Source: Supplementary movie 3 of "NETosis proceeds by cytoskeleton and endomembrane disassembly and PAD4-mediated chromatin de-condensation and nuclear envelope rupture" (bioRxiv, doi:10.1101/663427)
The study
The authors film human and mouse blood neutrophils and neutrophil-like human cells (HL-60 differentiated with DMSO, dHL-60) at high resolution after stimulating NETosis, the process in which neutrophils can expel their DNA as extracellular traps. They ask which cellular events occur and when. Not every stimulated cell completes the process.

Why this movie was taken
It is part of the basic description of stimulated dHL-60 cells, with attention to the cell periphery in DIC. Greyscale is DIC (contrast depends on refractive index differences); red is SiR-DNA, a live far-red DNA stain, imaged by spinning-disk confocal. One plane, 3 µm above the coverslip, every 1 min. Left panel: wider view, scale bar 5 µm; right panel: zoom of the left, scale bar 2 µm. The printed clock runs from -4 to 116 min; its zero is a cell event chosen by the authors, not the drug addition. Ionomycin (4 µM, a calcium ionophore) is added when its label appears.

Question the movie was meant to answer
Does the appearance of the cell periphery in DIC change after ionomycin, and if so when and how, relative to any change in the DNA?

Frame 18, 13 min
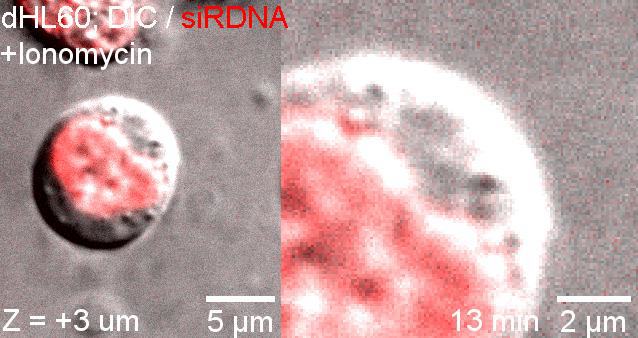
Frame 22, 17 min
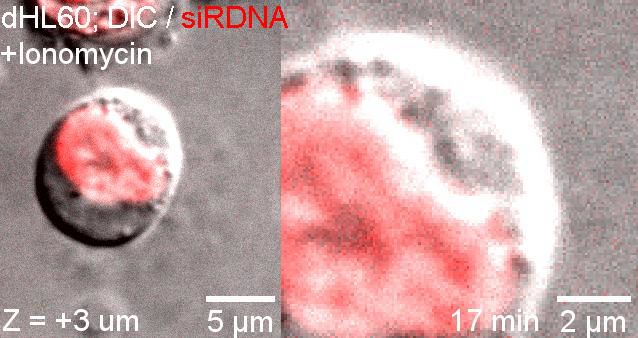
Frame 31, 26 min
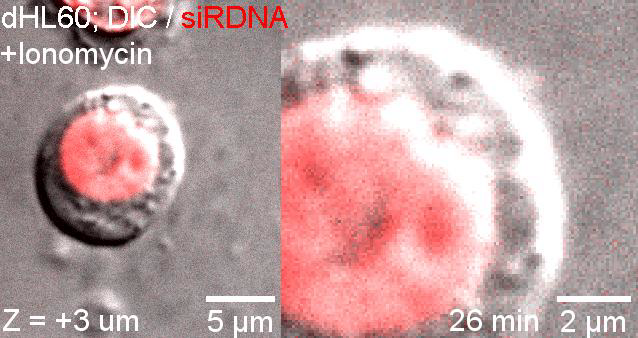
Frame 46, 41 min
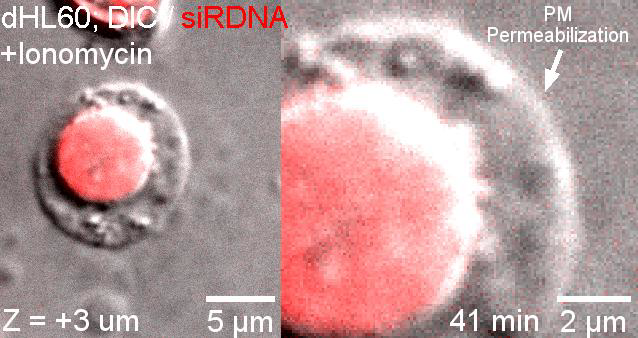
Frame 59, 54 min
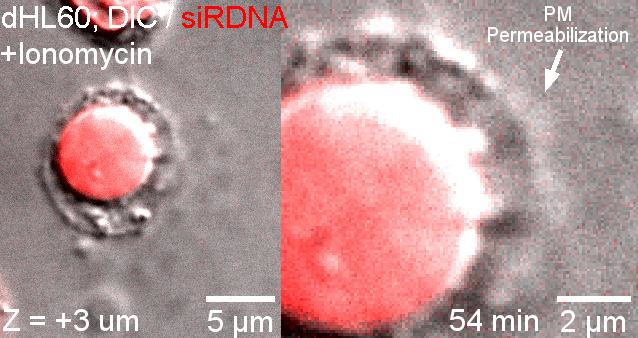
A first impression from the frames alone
The chromatin may keep a seam from the old nuclear gap through nuclear rupture. Seen: one DNA-poor gap dominates the merged nucleus at 16-20 min, narrows to an oblique slit by 26-41 min and is almost invisible by 50-54 min. In the first frame after the burst (55 min) an oblique dark streak is back, with similar orientation and the same relation to the small refractile spot. A streak of that orientation remains to the end. Inference: the smooth disc at 50 min may not be truly mixed. The lobes could have been pressed together along a cleft (old inter-lobe groove, envelope fold or nucleolar space) that reopened when the gel swelled. That would make NET chromatin a set of joined lobe territories with a weak plane, not a homogenised gel.

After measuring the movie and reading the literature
Post-rupture streak is DIC relief, not DNA seam
In the one cell filmed, the dark streak inside the swollen DNA is a real, lasting feature of the transmitted-light image, but it shows no measurable loss of DNA stain and does not map onto the earlier DNA-poor gap, so it is no evidence that the nuclear lobes stay separated by a seam.

The tests that would settle this (raw SiR-DNA, a z-stack, an envelope marker in this cell, a photo-labelled lobe) cannot be run from these files. What follows is one cell, read from a clipped and compressed overlay.

After ionomycin, the lobes of this dHL-60 nucleus merge, round up, become optically smooth and burst into the cytoplasm between frames 59 and 60. The first reader saw a DNA-poor gap before the burst and an oblique dark streak after it, and proposed that the gap had reopened, so that NET chromatin would keep a seam between lobe territories.

Both features exist. The gap is prominent at frames 20-28, thins to a slit at about frame 31 and is gone by frame 46. The streak is present from frame 60 to the end.

The proposed link failed the two tests that could be run. The first is DNA content. SiR-DNA adds to red only, DIC to all channels. The streak's core darkens red and green equally (dR -32.0, dG -33.3; R-G +1.3 +/- 1.2, no clipping), while artificial SiR losses of 25 of about 95 units were recovered and a pure DIC dip gave zero. The whole streak, both blobs and later windows show no meaningful deficit, though clipping around them could hide a few units. Movie 1, the same cell rendered differently, agrees weakly.

The second is position. Mapped through the burst with two refractile landmarks, the gap misses the streak by 1.2-1.9 um and the nearest slit tip by 0.65-0.74 um. A small dark mark beside the main spot, separate from the gap since about frame 38, maps within 0.2-0.5 um. This test is softer: slit and streak are roughly parallel, landmark scaling (1.28) disagrees with the radius ratio (about 1.5), one landmark's identity is inferred, and there is only one plane. A broad weak red dimming near the spot is unexplained.

The streak is therefore most likely a refractile remnant or fold seen in DIC. That it is not a resolvable DNA gap is measured; what it is, is untested.

A weaker idea survives. Of four dHL60 cells with lamina or inner-envelope label, three show an internal fold or spur, one keeps a long fold inside the DNA after rupture (Movie 6), and one shows none. Figure 2 shows such structures, but the text discusses rupture and retraction. Whether they separate DNA is unknown.

The source reports homogenised DNA stain; no seam was found in its text or Figures 1-2. Neubert et al. report self-similar swelling and almost uniform chromatin by STED. No new DNA structure remains.

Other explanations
1. Envelope fold from an inter-lobe cleft persisting as a membrane sheet (about 25%; a subtype of the DIC-structure explanation, not additional to it). For: 1 Lap2beta cell in Movie 6 keeps a Y-shaped fold to 56 min; spurs in Movie 7 and the lamin A cell of Movie 4. Against: no envelope marker in this cell; the lamin B1 cell of Movie 4 has no fold; the old gap does not map onto the streak.
2. DNA-poor seam reopening, the first reader's reading (about 5%). For: roughly parallel orientation (chance within 10 deg about 11%, inference) and the slit tip lies within 0.65-0.74 um. Against: no SiR deficit above roughly 5% in the core; gap off by 1.2-1.9 um and on the other side of the spot.
3. Nucleolar remnant (about 5%). It could account for the early gap, which the movie cannot identify, but not for a line without DNA deficit.
4. Codec artefact making the streak itself (under 3%). It persists for 60 frames and is seen in two files of the same cell.

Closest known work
Nearest paper opened: PMC6138659 (Neubert et al. 2018, keyword passages). Same: nuclear shape stays recognisable while chromatin swells (isomorphic swelling), lobes merge, lamin B1 ruptures; STED before cell rupture shows almost uniform chromatin (two neutrophils), against a coarse seam. Differs: PMA-stimulated human neutrophils; no tracking of an internal cleft through rupture. Left as new after this check: nothing for the DNA seam; only the untested idea that a persisting envelope fold partitions DNA.
PMC7132277 (published version of the source): tried, not in the open collection.
PMC7502743 and PMC8899566: seen in search results only, not opened.
Searches found no paper on lobe territories or seams in NET chromatin; the search covers titles and abstracts only.

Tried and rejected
- R-G as a SiR map before rupture: R is clipped in 45-56% of nuclear pixels, where R-G becomes inverted DIC.
- Left-panel chroma: too blocky, so the right-panel zoom was used.
- Automatic disc-normalised extremes: dominated by the spot and its shadow, so landmarks were used.
- Movie 1 as an independent repeat: same cell.
- DNA profile across the Lap2beta fold in Movie 6: not measured; only display saturation was read, and the DNA is clipped before rupture and noisy after.
- Tests needed but impossible here: raw channels, z-stack, envelope or nucleolar marker in this cell, photo-labelled lobe.

